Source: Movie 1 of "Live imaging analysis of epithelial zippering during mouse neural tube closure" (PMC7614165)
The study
A methods chapter on explanting live mouse embryos, imaging the closing spinal neural tube by confocal microscopy, and measuring the shapes of surface ectoderm cells where the two opposing neural folds meet (the site of zippering).

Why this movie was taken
It is the example recording for the method, from an embryo at E9.5 held still in static culture. It is a single greyscale panel showing the surface ectoderm in dorsal view around the zippering site, next to the still-open posterior neuropore (presumably the large dark gap at the bottom). The signal is a membrane-targeted fluorescent protein outlining cells, probably tdTomato in an un-recombined Rosa26 mTmG embryo with no other treatment; the caption does not state the genotype. The protocol uses maximum projections of z-stacks, with signal from the underlying tissue digitally removed, then deconvolution and drift correction. The sequence covers 37.5 min; the protocol gives 5 to 7 min between stacks, but the interval here is not stated. No clock or scale bar is shown.

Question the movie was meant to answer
How do the surface ectoderm cells around the zippering site behave over time, in shape, junctions and arrangement?

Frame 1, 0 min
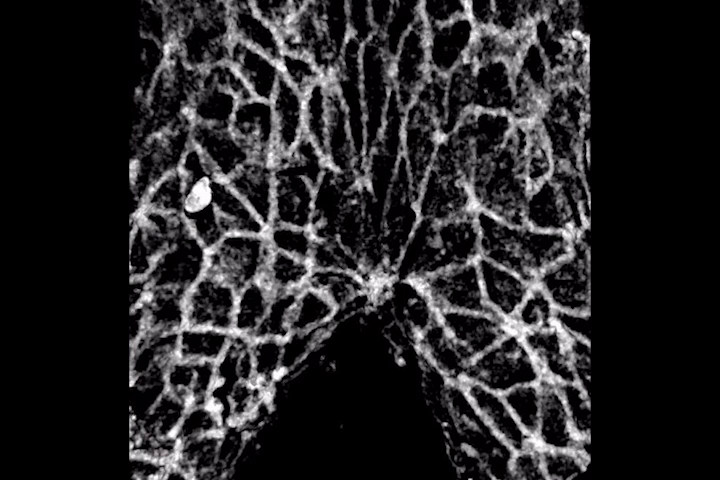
The surface ectoderm is the thin epithelial sheet, future epidermis, covering the two neural folds. In the mouse spine at this stage, closure advances tailward like a zip. At the zippering site, ectoderm cells from the left and right folds meet, make new contacts across the midline and cover the newly closed tube. Other work on this site describes a semi-rosette of cells anchored there through integrins, with actomyosin cables along the neuropore rims. The membrane label shows cell outlines but not those molecules, so the movie tests how cell shapes and junctions change as the folds join.

Here the neuropore is still open and the folds meet at its apex. Membranes from both sides converge on one bright focus there, as expected of a semi-rosette, although overlapping membranes in the projection could add to the brightness. Over the closed midline, cells are long and narrow along the body axis, and several borders taper toward the focus, whereas lateral cells are broader and polygonal. In other work, cutting single borders showed that this elongation is not caused by tension being higher along the axis; cells seem to lengthen actively, narrowing their far ends as they leave the zippering site (PMC10618430). One frame cannot show that process. Thin membrane edges line the open rims. The gap looks empty probably because the underlying neural signal was removed.

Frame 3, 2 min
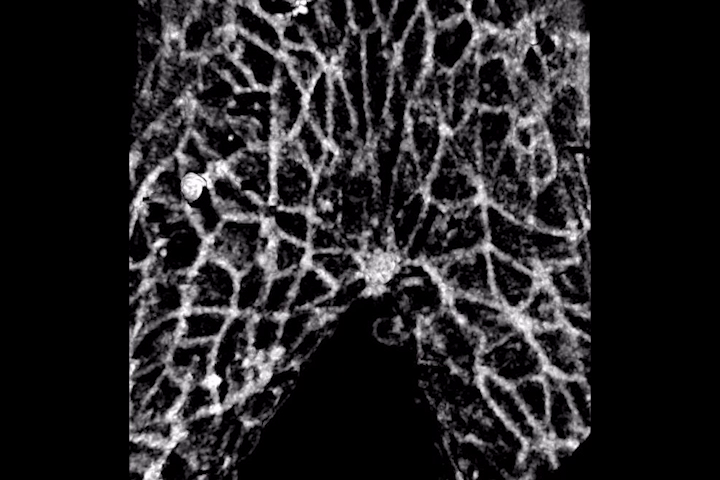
The semi-rosette stays assembled while its cells reorganise their membranes at the apex, but the zip has not clearly moved forward. The focus where cells from both folds meet is now rounder and more densely filled with membrane. This could mean that cell tips are packing in or ruffling there, or that more overlapping membrane has been captured in the projection. The apex and its lateral neighbours shift headward together, so this is mostly whole-tissue movement or residual drift rather than the fork reopening.

Just tailward of the focus, a rounded membrane outline now bulges into the gap beside one rim. Other work describes Rac1-dependent ruffles from surface ectoderm at this site, which help the folds make contact. This may be such a protrusion, but a bleb or a detaching cell would look similar.

Many lateral cells can still be matched by their junctions, and midline cells remain elongated, so large-scale neighbour exchange is not evident over this short interval.

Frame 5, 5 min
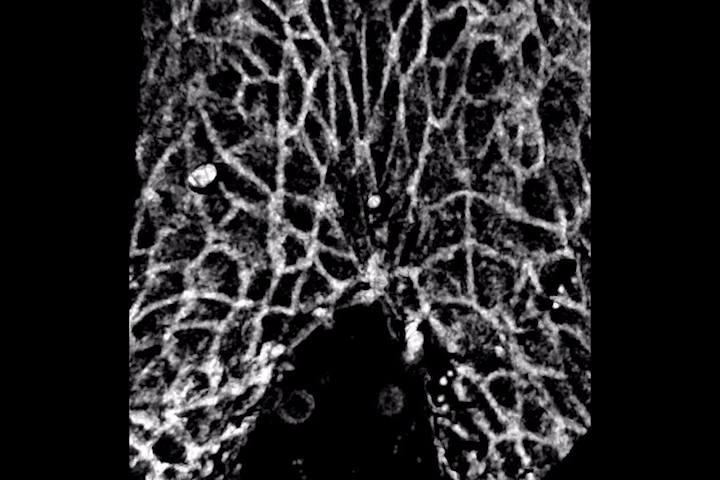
The lateral ectoderm is drawing toward the midline around the zippering site, but the neuropore itself has not yet narrowed. Recognisable junctions on both sides have shifted medially, while the apical focus has barely moved and the distance between the rims is unchanged. The sheet between matched junctions narrows by about 9% level with the fork, and by about 5% far headward, where the tube is already closed. Opposite shifts on the two sides are hard to explain by drift alone. However, narrowing without rim movement, including over closed tissue, suggests that the whole back is bending or tilting, so that the sheet near each rim is seen more edge-on. The focus may have edged tailward relative to some neighbours, but the fork is blunter, so a completed zipping step is not clear.

The semi-rosette's dense membrane cluster has loosened into a smaller, irregular focus, with thin strands running toward one rim. Its membranes are probably being remodelled or have flattened, so the earlier packing was not a steady build-up.

The rounded outline beside the rim is gone, and two similar outlines now lie free in the gap. This favours blebs or detached cells over a stable ruffle, though identity cannot be tracked. Compact bright bodies at that rim and over the midline are probably cell debris or dying cells.

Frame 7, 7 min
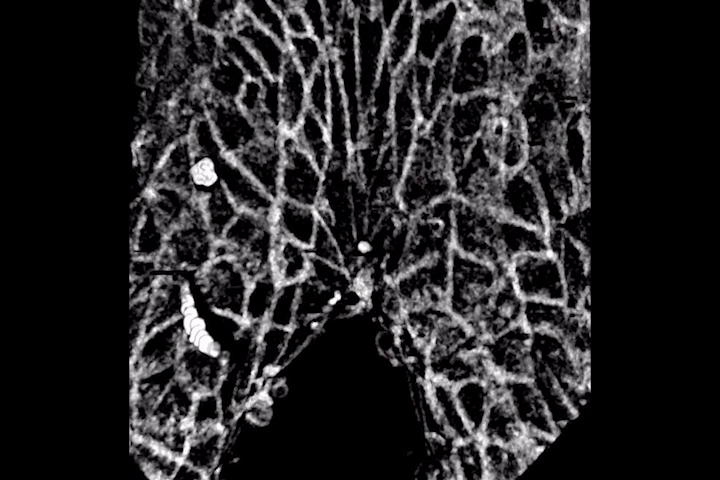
The ectoderm on the two folds is still converging around the zippering site, now unequally, while the neuropore keeps its width. Junctions on one side shift toward the midline; their counterparts hardly move medially but slide tailward. The sheet between them narrows by just under a tenth level with the fork and by about 5% far headward over the closed tube. The rims stay almost the same distance apart, so bending or tilting of the back may account for much of this. The semi-rosette focus and fork apex move tailward too, but no farther than nearby junctions: more than those on one fold and less than those on the other. The fork is therefore being carried with stretching tissue, and no zipping advance is shown.

Along both rims, long thin membranes now run parallel to the edge, and one rim has lost much of its irregular bright membrane. Rim cells under cable tension would align this way, but different capture of this steep edge could look similar.

Rounded outlines now sit against both rims and none float free, so blebs, detached cells and protrusions remain possible. The compact midline body moved tailward much farther than nearby junctions, indicating loose debris. The lateral beaded chain is probably one body drifting during the z-stack, and the dark area beside it missing signal rather than a tear.

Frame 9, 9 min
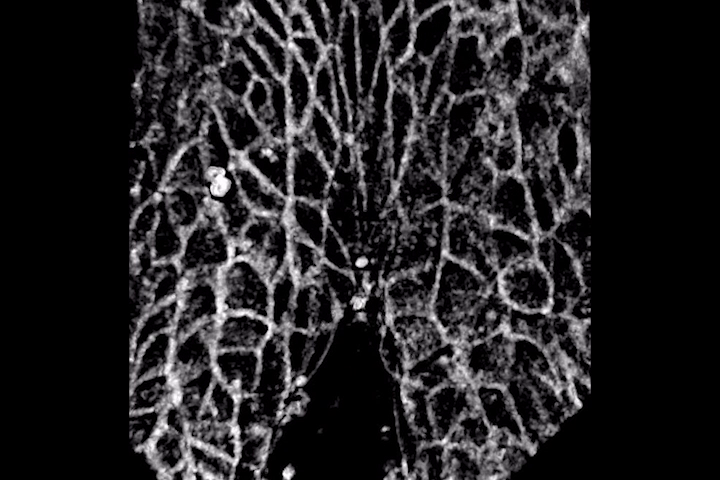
The two neural folds are now drawing together on both sides, and the neuropore is closing mainly by narrowing. For the first time the rims themselves approach: the gap loses about 40% of its width. Recognisable lateral junctions shift medially on each fold, much more level with the fork, where the sheet narrows by about 15%, than far headward over the closed tube, where it narrows by about 4%. The ectoderm keeps its neighbours and largely moves as a sheet. This would fit contractile rims and tissue forces bringing the folds together, but neither is labelled, and tilt could contribute.

The semi-rosette focus moves tailward relative to lateral junctions, but the fork apex advances less. Some of that shift may therefore be membrane remodelling; a new midline contact is still not resolved. The rims now meet at a sharper angle, and the rim clump has shrunk, with the rounded outlines beside it collapsed or lost.

Continuous cell borders occupy the former dark lateral area, confirming missing signal rather than a tear. In the opposite fold, one polygonal cell has become nearly circular, possibly rounding for mitosis, though no chromosomes are labelled.

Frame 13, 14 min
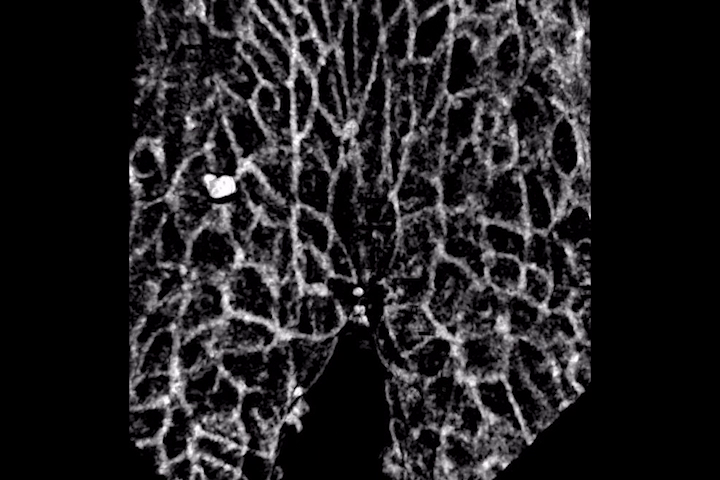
A surface ectoderm cell in the fold wall appears to have divided while the neuropore kept narrowing. The cell that had become nearly circular is replaced by two smaller, adjoining cells with a membrane between them, together filling about the same space. This strongly supports the earlier guess of mitotic rounding. The shared border runs roughly along the body axis, so the daughters lie side by side across the fold; division adds cells without visibly interrupting closure.

Both rims move slightly further medially and the gap narrows by roughly a tenth, more slowly than before. The fork apex edges tailward, but junctions on one fold move tailward too while some on the other move headward, so tilt or rotation contributes and a zipping step is not established. On one fold, a more continuous border now curves from lateral junctions toward the apex, possibly a line of tension. The compact midline body has again slid tailward past its neighbours, as loose debris would.

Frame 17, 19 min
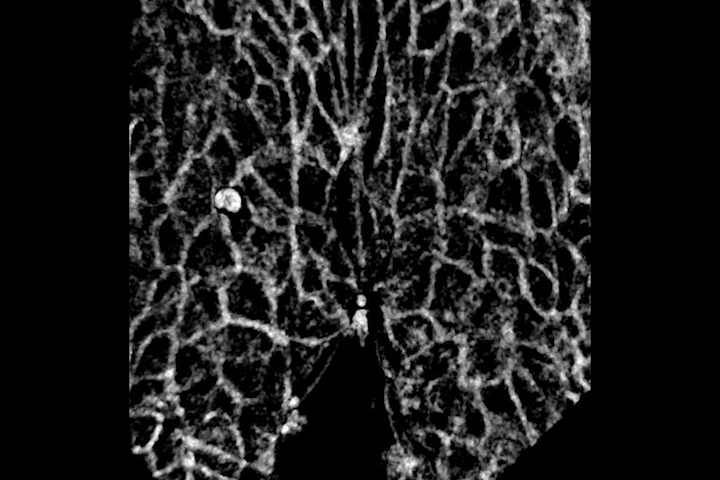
The folds are now largely holding their position while cells remodel around the zippering site. The gap is almost unchanged in width, so narrowing has nearly paused; the apex and neighbouring junctions edge tailward together, without a clear zipping step.

Over the closed midline, a small membrane knot has broadened into a denser node where several long cells converge. Their tips may be crowding together like a rosette, though overlapping membrane could contribute. Tailward of it, slender borders run more distinctly toward the apex, so these cells remain elongated along the axis.

The continuous border curving from one fold to the apex persists, which fits a stable line of tension but does not measure force. A border just tailward of it fades, perhaps leaving the captured surface; cell fusion cannot be inferred.

The presumed daughter cells remain side by side, the more lateral one now a longer oval, as if settling back into the sheet. The bright body on the opposite fold rounds up and slides past stationary junctions, consistent with a loose dying cell or debris.

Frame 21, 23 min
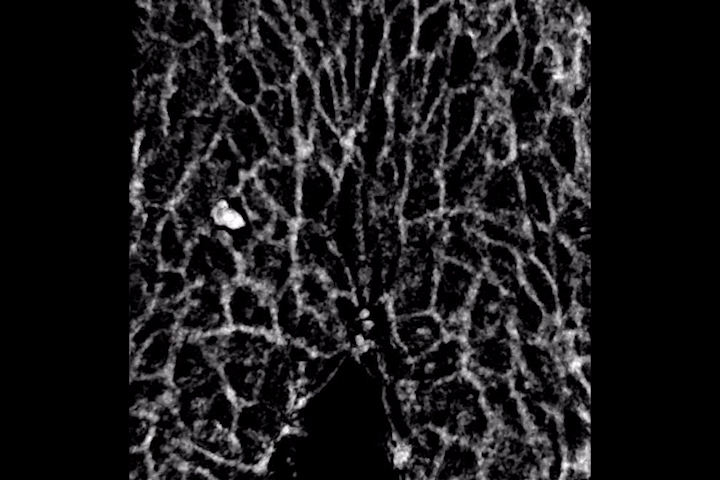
The fork is advancing tailward again, and this time the gap shortens at its apex with no further narrowing. The apex and the medial end of the curved border that reaches it move tailward by roughly half a lateral cell's width. The movement is lopsided: on the fold carrying that border, medial cells follow about half as far, whereas junctions on the opposite fold and far laterally hardly move. Part of the advance is therefore tissue being carried along, yet the apex outruns its neighbours on both sides, which makes this the clearest zipping advance so far. No new midline junction can be traced across it, and a dark strip beside the opposite fold leaves that contact unresolved.

As the fork moves, the dense focus there separates into small rounded bodies strung along the midline, some now headward of the apex. They may be blebs or debris left behind, or remnants of membrane from remodelled contacts, so this focus was probably not all semi-rosette junctions.

The midline node over the closed region has tightened again, which weakens the idea of progressive rosette crowding. The more lateral presumed daughter is narrower and spindle-shaped. The bright body on the opposite fold has become lobed, as a fragmenting dying cell would.

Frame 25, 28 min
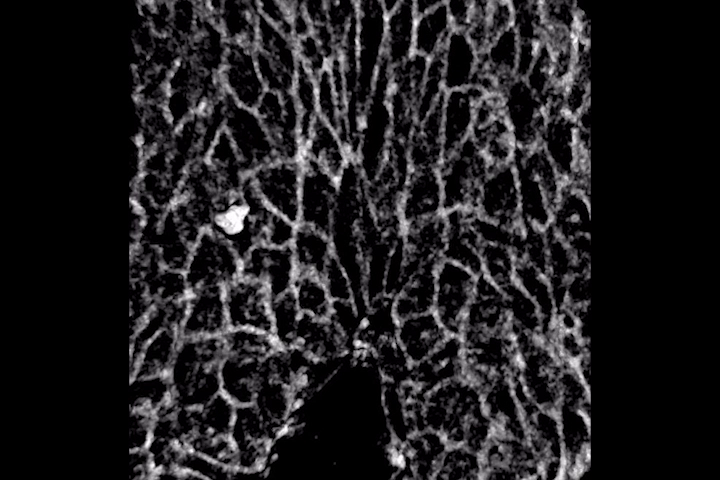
The zippering site is consolidating more than advancing: the apex edges only slightly tailward, as far as its neighbours, while the gap keeps its width. A thin border from the opposite fold, which earlier ended at the dark strip, now crosses it to meet the tip of the midline border just headward of the fork. This is the best candidate so far for a contact joining both folds, though it could be recovered signal. Fine membrane mesh also fills much of the strip further tailward. The rounded bodies, earlier strung along the midline, shift tailward and mostly regroup at the fork, so they were not simply left behind. They may be attached blebs or membrane folds, or trapped debris.

Headward, long midline cells form a clearer wedge tapering to the fork, while the node over the closed region loosens and slides tailward past steadier lateral junctions, suggesting local rearrangement or shear along the midline.

The curved border that earlier ran near the rim to the apex loses its medial stretch, breaking into dots and small rings, which weakens the idea that it was a stable line of tension. Headward of it, polygonal outlines become more complete, probably through better capture. The bright body rounds up, then becomes angular, without separating into pieces, which weakens the earlier reading of fragmentation.

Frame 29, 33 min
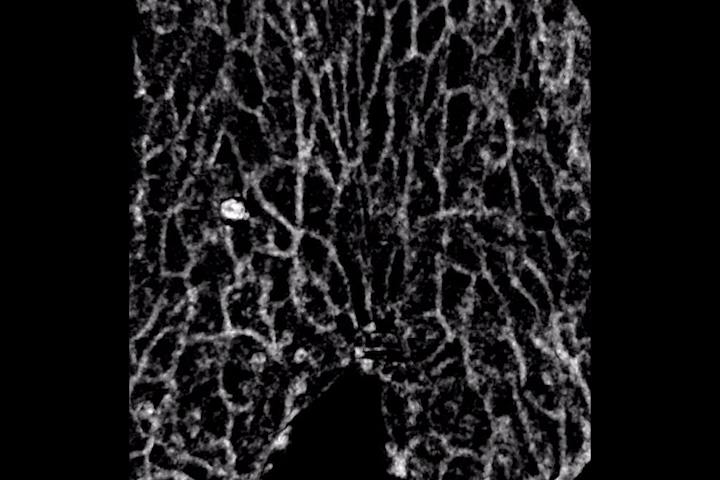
Medial ectoderm is being carried tailward with the zippering site, but unequally on the two folds, and the gap no longer narrows. On one fold the movement fades gradually from midline to side, so the medial cells travel with the apex and the midline tissue headward of it. On the opposite fold, junctions hardly move tailward and, near the fork, slip slightly away from the midline. This supports the idea of shear along the midline, sharpest against the opposite fold. Because neighbours on one side travel with the apex, a new zipping step is not established.

A second curved border, headward of the one that broke up, still runs from lateral junctions toward the apex. Between it and the rim, a compact polygonal cell lengthens obliquely toward the apex, perhaps drawn out by this flow or changing shape actively.

Near the apex on that fold, small ring-like membrane outlines become distinct, perhaps blebs or ruffles seen end-on. The fine mesh across the fork, read earlier as possible bridging, now includes straight parallel streaks typical of scanning or processing, so that part of the contact remains uncertain.

The bright body becomes smaller and rounder and drifts slightly headward against the tissue, as loose dying material would.

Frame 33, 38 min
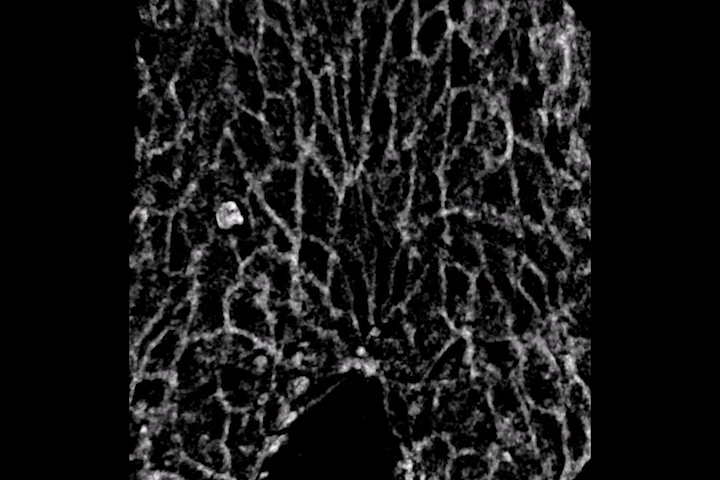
The zippering site ends the movie holding its ground. The fork apex shows no clear advance beyond its neighbours, and the gap widens slightly beside the opposite fold, where the rim and a nearby junction shift laterally while the other fold stays nearly still. Closure seems to pause or slacken here, perhaps as force eases on one fold, though tilt could do the same.

Over the closed midline, the node again slides slightly tailward past steadier lateral junctions, extending the midline shear. The second, more headward curved border breaks into a kinked path with a side branch, so like the first it was not a lasting continuous line. Beside it, a small cell profile disappears; the cell may have constricted or moved below the captured surface.

At the fork, the lower membrane bodies spread into a broader patch spanning both rims, while two compact bodies stay separate just headward. The parallel streaks are gone, confirming an artefact, but no new junction resolves.

The bright body swells and becomes notched, as blebbing debris might, without fragmenting.

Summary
The surface ectoderm covers both neural folds and joins across the midline at the zippering site. In other work, integrin-anchored semi-rosette cells and contractile actomyosin rims support this closure; neither is labelled here.

At 0 min, membranes from both folds converged at the fork, with elongated midline cells headward and broader polygonal cells laterally. From 2 to 7 min, lateral junctions moved medially but the gap kept its width, and the closed region headward narrowed a little too, so bending or tilting of the back probably contributed. Between 7 and 9 min the gap lost about 40% of its width, then roughly another tenth by 14 min, while cells moved largely as a sheet. A rounded cell in one fold appeared to divide between 9 and 14 min. Narrowing then nearly stopped at 19 min. By 23 min the fork had advanced tailward past junctions on both sides, the clearest zipping advance, with medial cells of one fold following. At 28 min a thin border from the opposite fold reached the midline. From 28 to 33 min, medial tissue of that first fold crept tailward with the fork, while the opposite fold stayed behind. At 38 min, the fork held its place and the opposite side of the gap widened slightly. Closure was therefore uneven, although tissue tilt and surface capture affect the measured movements.

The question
The movie answers this partly. Cell shape and arrangement are clear: midline cells stay long and taper toward the fork, while lateral cells stay broader (0, 7, 14, 28 and 38 min). Many lateral junctions persist as the sheet moves medially (2 to 14 min), so wholesale neighbour exchange is not evident. Medial cells later slide tailward relative to lateral cells and, more sharply, to the opposite fold (19 to 38 min), and the fork advances most convincingly at 23 min.

Junction behaviour at the fork is mostly unresolved. Its membrane cluster loosens, separates and regroups, and one thin border joins the opposite fold to the midline at 28 min, but recovered signal could explain it. No persistent semi-rosette cell can be followed. Two curved borders that looked like lines of tension break up by 28 and 38 min. Tension cannot be read from shape alone; ablation in other work found that midline elongation is not due to tension being greater along the axis (PMC10618430).

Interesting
Narrowing and fork advance are partly separate in time: the gap narrows between 7 and 14 min, whereas the clearest zip comes at 23 min. Fold approach and contact formation may be separately controlled. Confidence is moderate, since junctions converge before the rims do and tilt contributes. Three-dimensional tracking in several embryos, with rim ablation or integrin disruption at the fork, could test this.

Midline tissue shears tailward, and lopsidedly: between 14 and 38 min, the fork and the node over the closed tube move about one lateral cell diameter, nearby cells of one fold follow about half as far, and the opposite fold hardly moves tailward. The fork may be more firmly joined to one fold, one fold may be pushed tailward, or the embryo may be rotating slightly. Confidence in the asymmetry is moderate, in its cause low. Mosaic labelling and ablation of midline junctions on each side would distinguish these.

A cell in the fold wall rounds at 9 min and is replaced by two adjoining cells at 14 min, lying side by side across the fold. Division may add cells without breaking the sheet. Confidence in division is fairly high, but one case says nothing general about orientation. A histone reporter and many tracked divisions would test it.

